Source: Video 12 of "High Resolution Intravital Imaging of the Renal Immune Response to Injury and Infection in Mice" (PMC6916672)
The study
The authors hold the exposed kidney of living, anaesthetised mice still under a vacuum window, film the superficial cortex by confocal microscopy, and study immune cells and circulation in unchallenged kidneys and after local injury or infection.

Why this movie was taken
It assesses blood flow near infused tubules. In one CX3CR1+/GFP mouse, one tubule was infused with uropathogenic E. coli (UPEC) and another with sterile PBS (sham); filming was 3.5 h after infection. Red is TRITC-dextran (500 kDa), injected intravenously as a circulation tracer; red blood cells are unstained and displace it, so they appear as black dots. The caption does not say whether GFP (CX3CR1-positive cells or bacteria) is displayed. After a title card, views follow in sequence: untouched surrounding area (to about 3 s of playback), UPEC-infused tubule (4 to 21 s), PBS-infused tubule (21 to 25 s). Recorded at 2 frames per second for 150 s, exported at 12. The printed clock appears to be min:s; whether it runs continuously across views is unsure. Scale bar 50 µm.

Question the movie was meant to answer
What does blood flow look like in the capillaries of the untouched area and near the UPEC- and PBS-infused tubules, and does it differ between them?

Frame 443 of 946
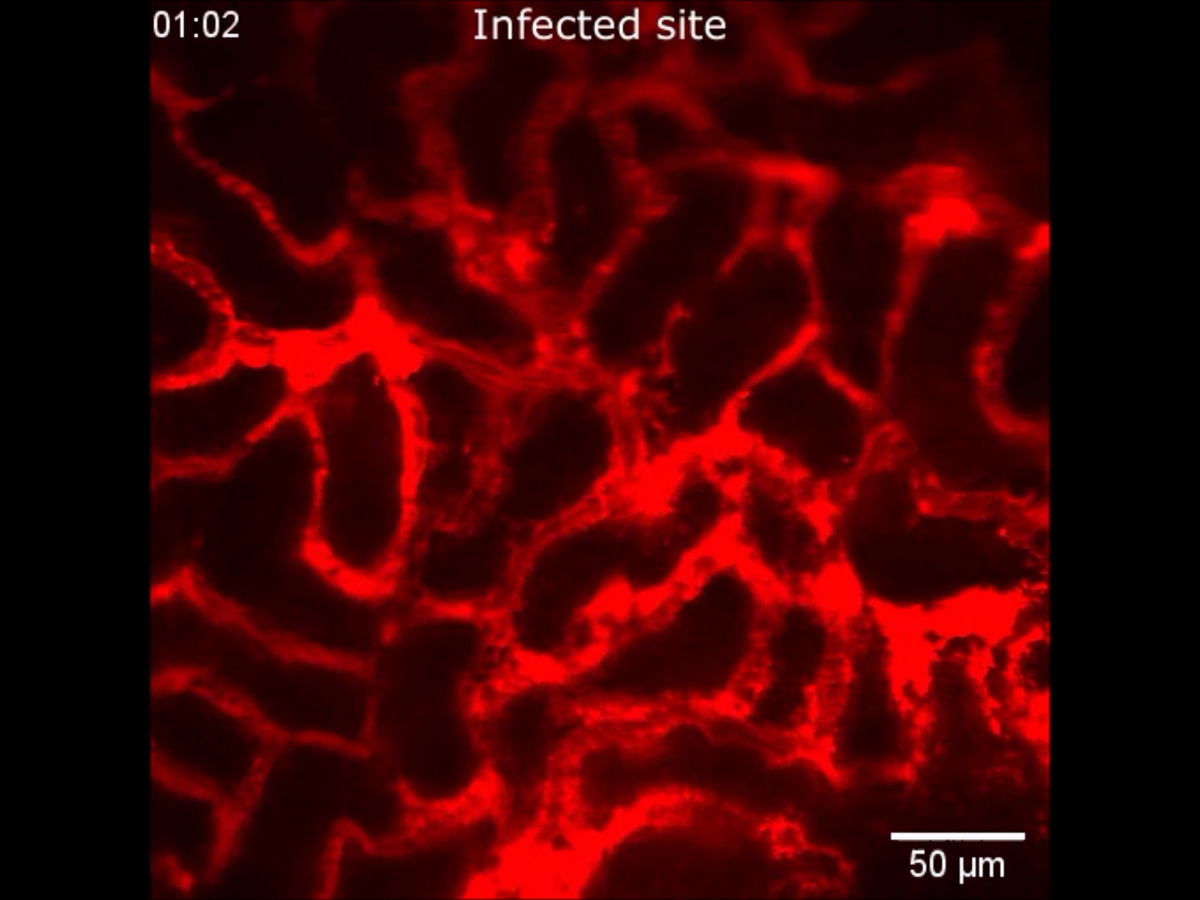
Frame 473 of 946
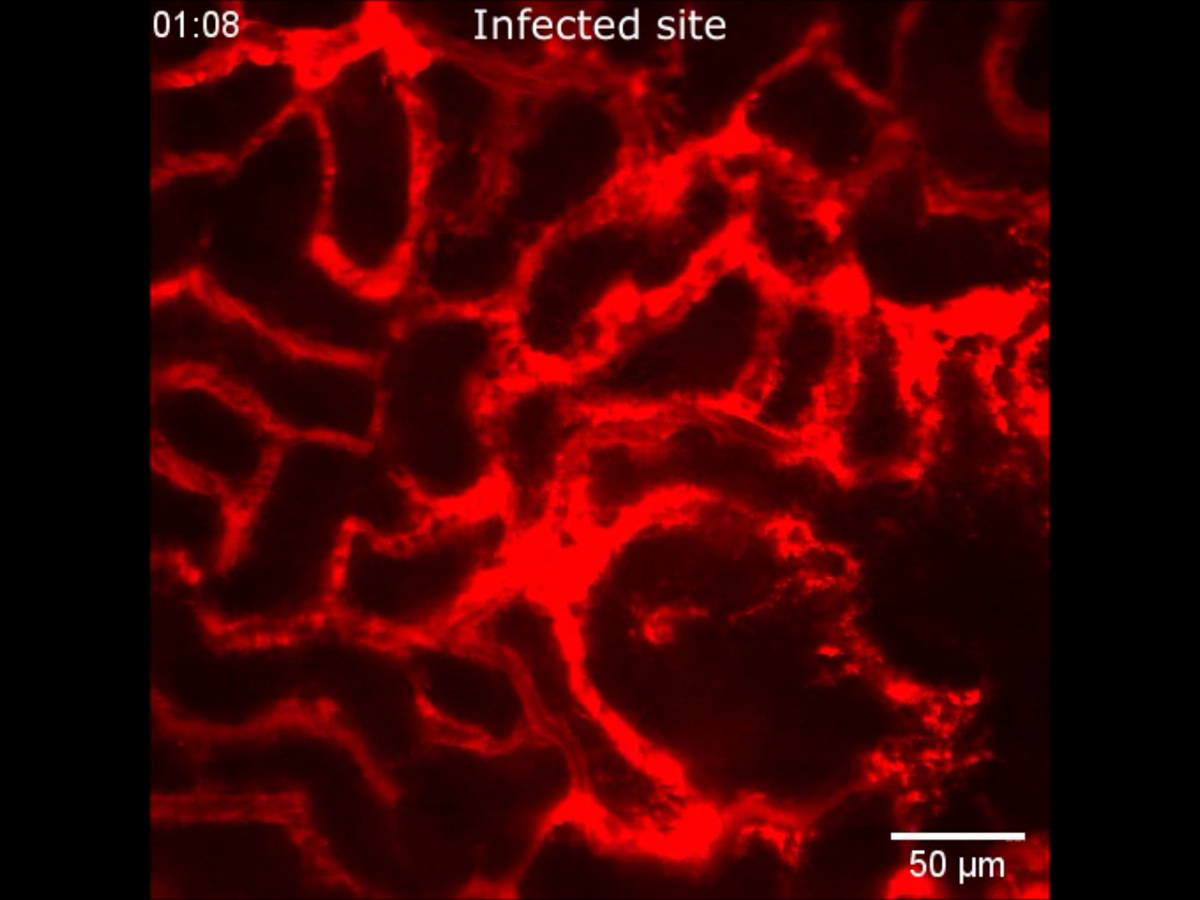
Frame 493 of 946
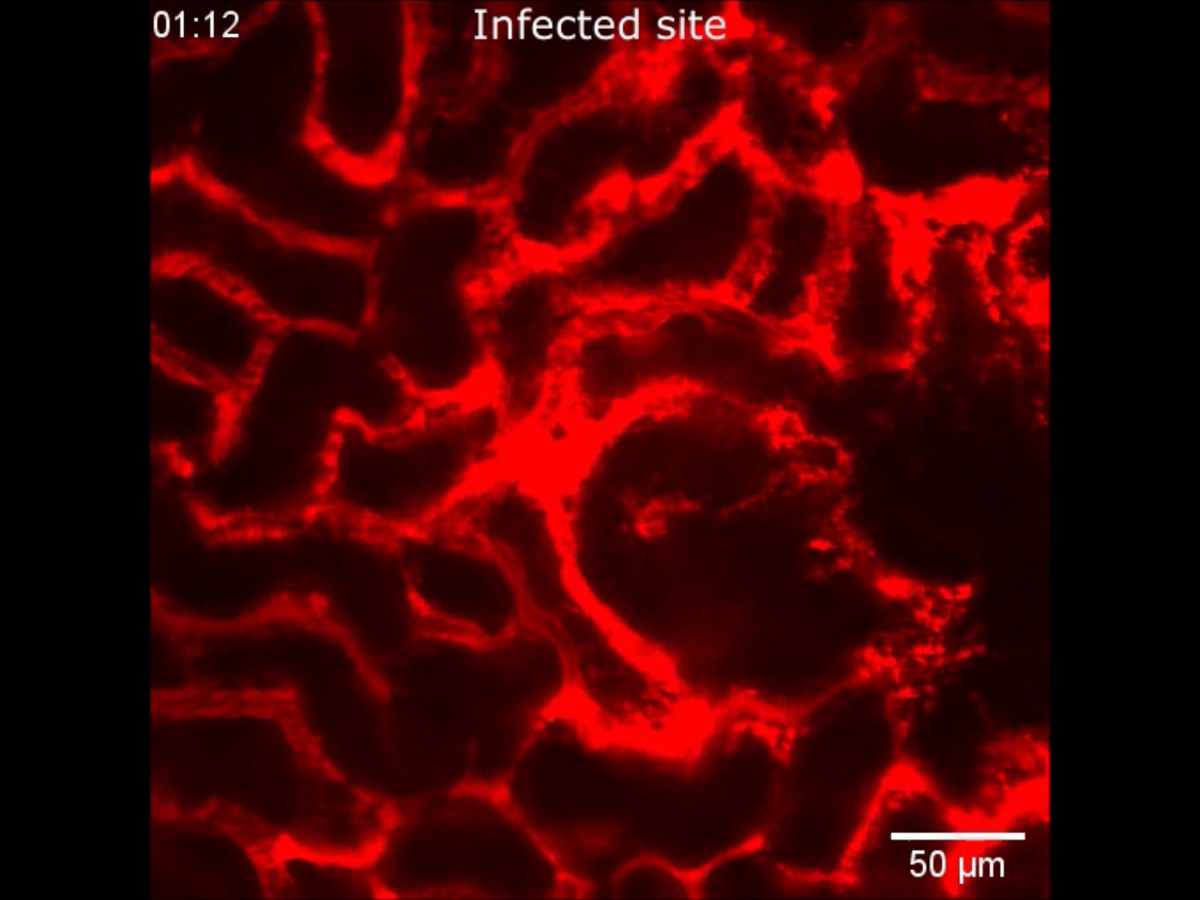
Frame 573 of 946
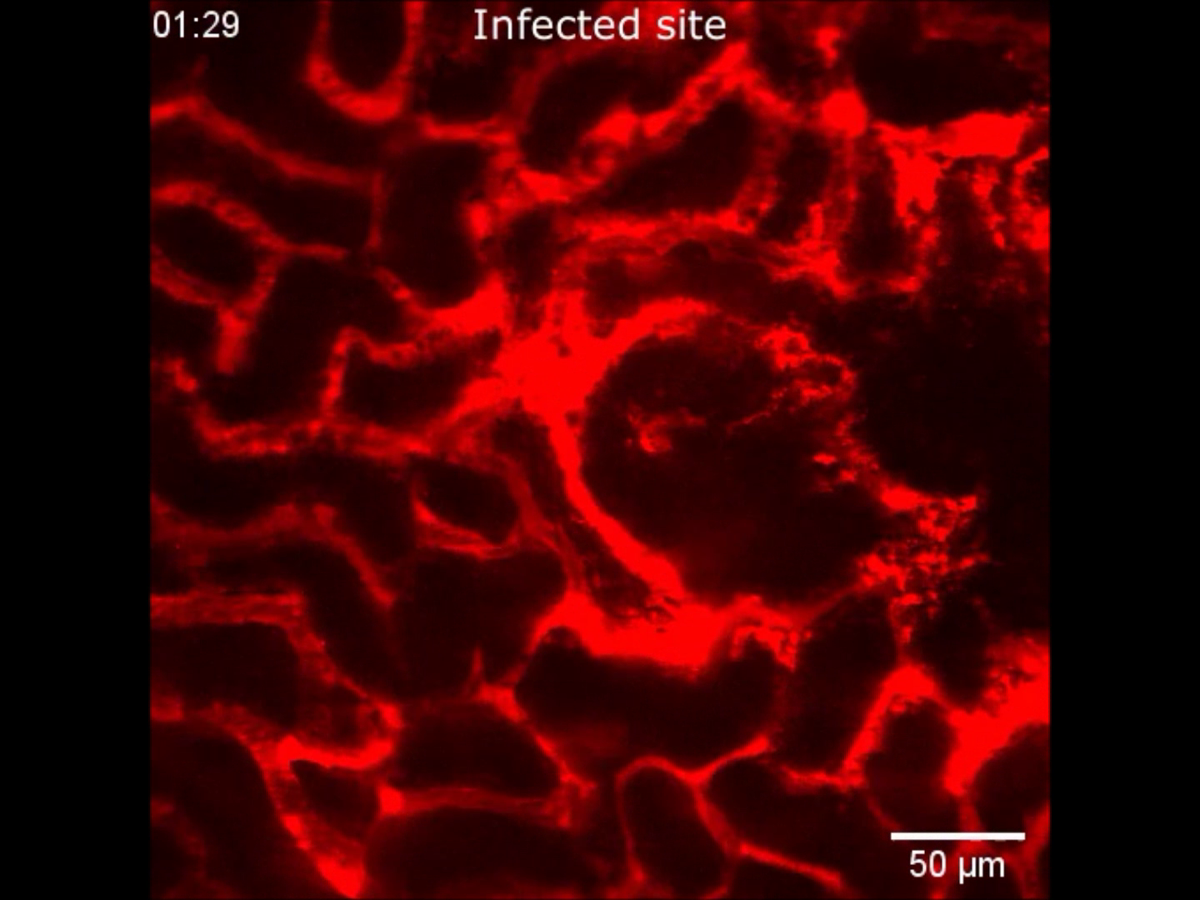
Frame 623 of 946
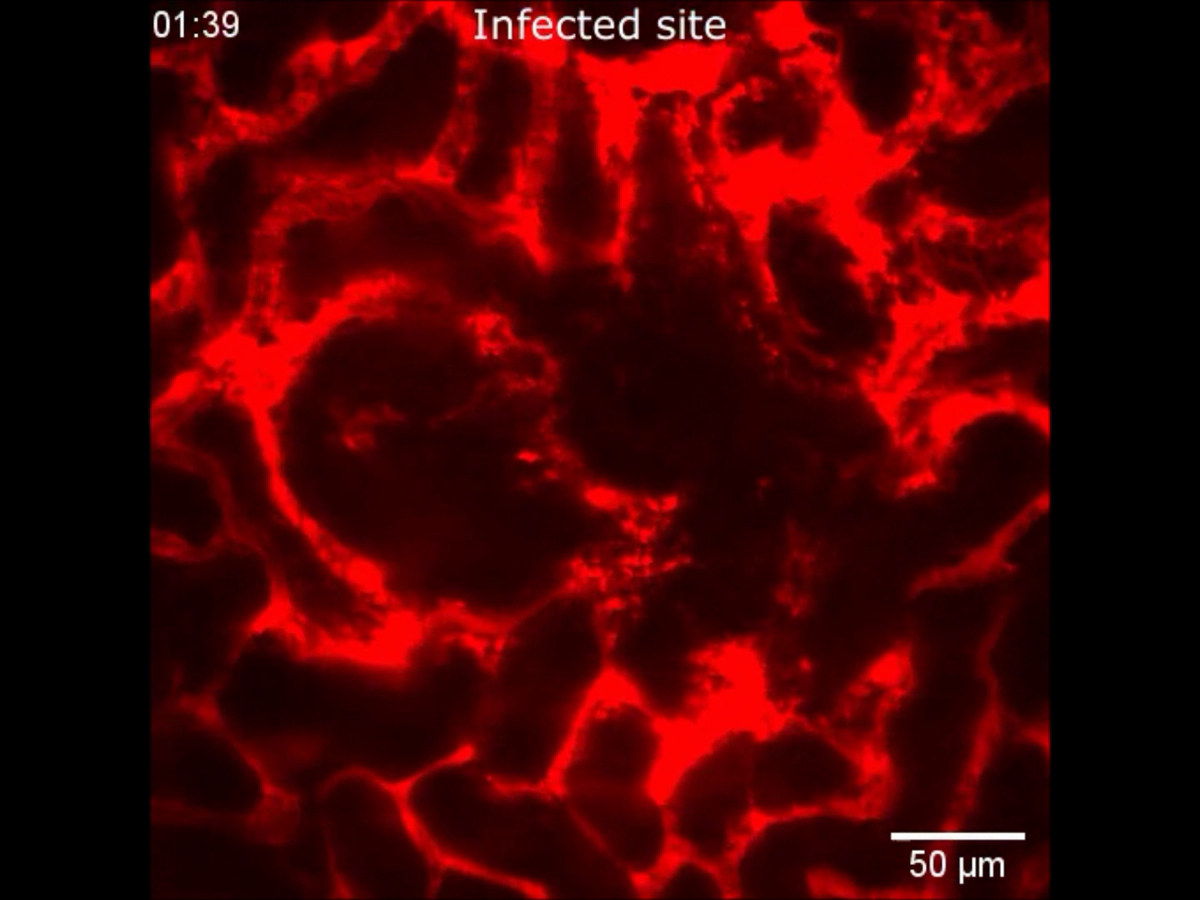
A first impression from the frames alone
Probably flowing capillaries lie within about 30 µm of arrested ones. Seen: in a near-steady stretch, streaks and crossbands in the border vessel change from frame to frame, while the fragments and thread keep their fine pattern through this and later returns of focus. Known: other work reports capillary clotting near UPEC-infused tubules within hours. Inference: shutdown works branch by branch, and connected vessels may carry the diverted blood. A sharp edge implies a short-range trigger rather than a regional pressure drop.

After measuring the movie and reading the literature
Moving and frozen vessels beside a kidney lesion
Beside a damaged patch in one mouse kidney, one over-bright vessel still shows dark shapes changing inside it while bright fragments further off stay frozen, but frozen and changing vessels also occur near the salt-water-injected tubule, so the movie does not tie this pattern to infection.

What cannot be tested comes first. There is no clot or vessel-wall label, no line scan, and only one animal with one UPEC view. Whether the static material is a stopped capillary, and why, remains open.

What is seen is that the descending limb bordering the rounded dark area changes inside. With duplicates and breath-blurred frames removed, dark bands appear there in 24 of 30 sharp frames, against 7 and 6 of 30 in two fragment regions. At a stricter threshold the counts are 20, 2 and 3. In the nine matched frames they are 4, 0 and 0. The fragment counts are not zero over the long stretch, so focus or alignment contributes; bands remain in 16 of 21 frames where the fragments are quiet. An ordinary outer vessel, the positive control, gives 24 of 30.

The fragments keep their pattern for about 44 s. The hooked thread does so for about 28 s, after which its match drops to 0.80-0.90. Distance needs correcting: only the hook lies about 25 µm from the limb, while the sampled fragments are 81-106 µm away. So the '30 µm' claim rests on one thread not shown to be a vessel. The arch top and bulge are too clipped to judge, and ordinary correlation in the limb (0.956) barely separates it from static pieces.

The limb is much brighter than the outer vessel (median 245 against 138). The authors treat such brightness as perturbed flow, caused by leakage or bleeding with UPEC or PBS. Clipping prevents saying that it carries fewer red cells.

The PBS view argues against an infection-specific reading. A dotted vessel there gives 0 of 7 events and correlation 0.93; vessels 46 and 72 µm away give 4 and 3 of 7. The separation is wider than 30 µm centre to centre and one of those vessels still correlates at 0.90, so this is a parallel, not an exact match. The UPEC view has more static area (30% against 3%), but this is one animal with different framing.

Diverted blood and a short-range trigger are untested. In rats, peritubular capillaries near a UPEC-infused nephron shut down while glomerular capillaries and adjacent arterioles keep flowing (PMC3044688). This is a new mouse example of a known kind. What remains new is small: one over-bright border segment that still changes. Unsaturated line scans with platelet and fibrin labels, in several leak-free UPEC and PBS infusions, would settle it.

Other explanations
1. Infusion injury or leakage, not bacteria, is the main cause (about 65%; compatible with the best explanation). For: at the PBS view a dotted vessel has 0 of 7 band events and median correlation 0.93 (minimum 0.88), while one vessel has correlation 0.35 and 3 of 7 events (72 µm centre to centre) and another 4 of 7 events (46 µm, though correlation is still 0.90); the authors' statement. Against: the static share of vessel-mask pixels is 30% at UPEC and 3% at PBS, but framing differs and the mask includes haze. PBS separations under 30 µm were not cleanly shown: the pixel distance of 1.9 µm includes vessel edges.
2. Fragments and hook are leaked, engulfed or cell-bound dextran, not stopped capillaries (about 50%). For: ragged grains, no continuous lumen. Against: a tail links the lower fragments to the bulge. Not testable here.
3. UPEC-triggered clotting confined to the infected nephron (about 25% as main cause). For: rat work. Against: no clot marker; PBS shows a similar pattern.
4. Focus, breathing or alignment makes the bands (about 7%). For: fragment boxes fire in some of the same frames, e.g. 609, 613, 693. Against: bands remain in 16 of 21 frames where the fragments are quiet.
5. Diverted blood in the border vessel (under 10%): flow was not measured.

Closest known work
PMC3044688 (opened by passages) is nearest: rat, single-nephron UPEC infusion, same 500 kDa dextran; peritubular capillaries shut down over hours while glomerular capillaries and adjacent arterioles keep flowing, and uninfected neighbouring nephrons keep filtering. Same: stopped and flowing vessels near one infected nephron, read from red-cell shadows. Differs: rat, longer follow-up, no frame-by-frame test of one border vessel. PMC6916672 (opened): source, as above. PMC12128961 (abstract opening seen; targeted read gave no match): cisplatin injury in mice with progressive perfusion defects. The rat coagulation paper cited as reference 17 was not found in open text. Left as new: only a frame-by-frame demonstration, in one mouse vessel, that an over-bright border segment still changes.

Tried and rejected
Plain limb correlation (0.956) would nearly meet the first reader's refutation test; edges and clipping dominate it, so bands inside the vessel core were counted with the same detector in static and moving controls. My earlier claim that the border vessel carries only sparse cells was dropped: 24 of 30 frames have bands, as in the outer vessel. The claim that the hook is frozen for 44 s was cut to about 28 s. The claim that PBS arrest lies very close to flow was cut to 46-72 µm centre to centre. Static area shares (30%, 3%, 1%) were rejected as infection evidence: framing, breathing blur, one animal. Duplicates and defocus were removed. Flow speed was not attempted: bands cannot be followed between 0.5 s frames.

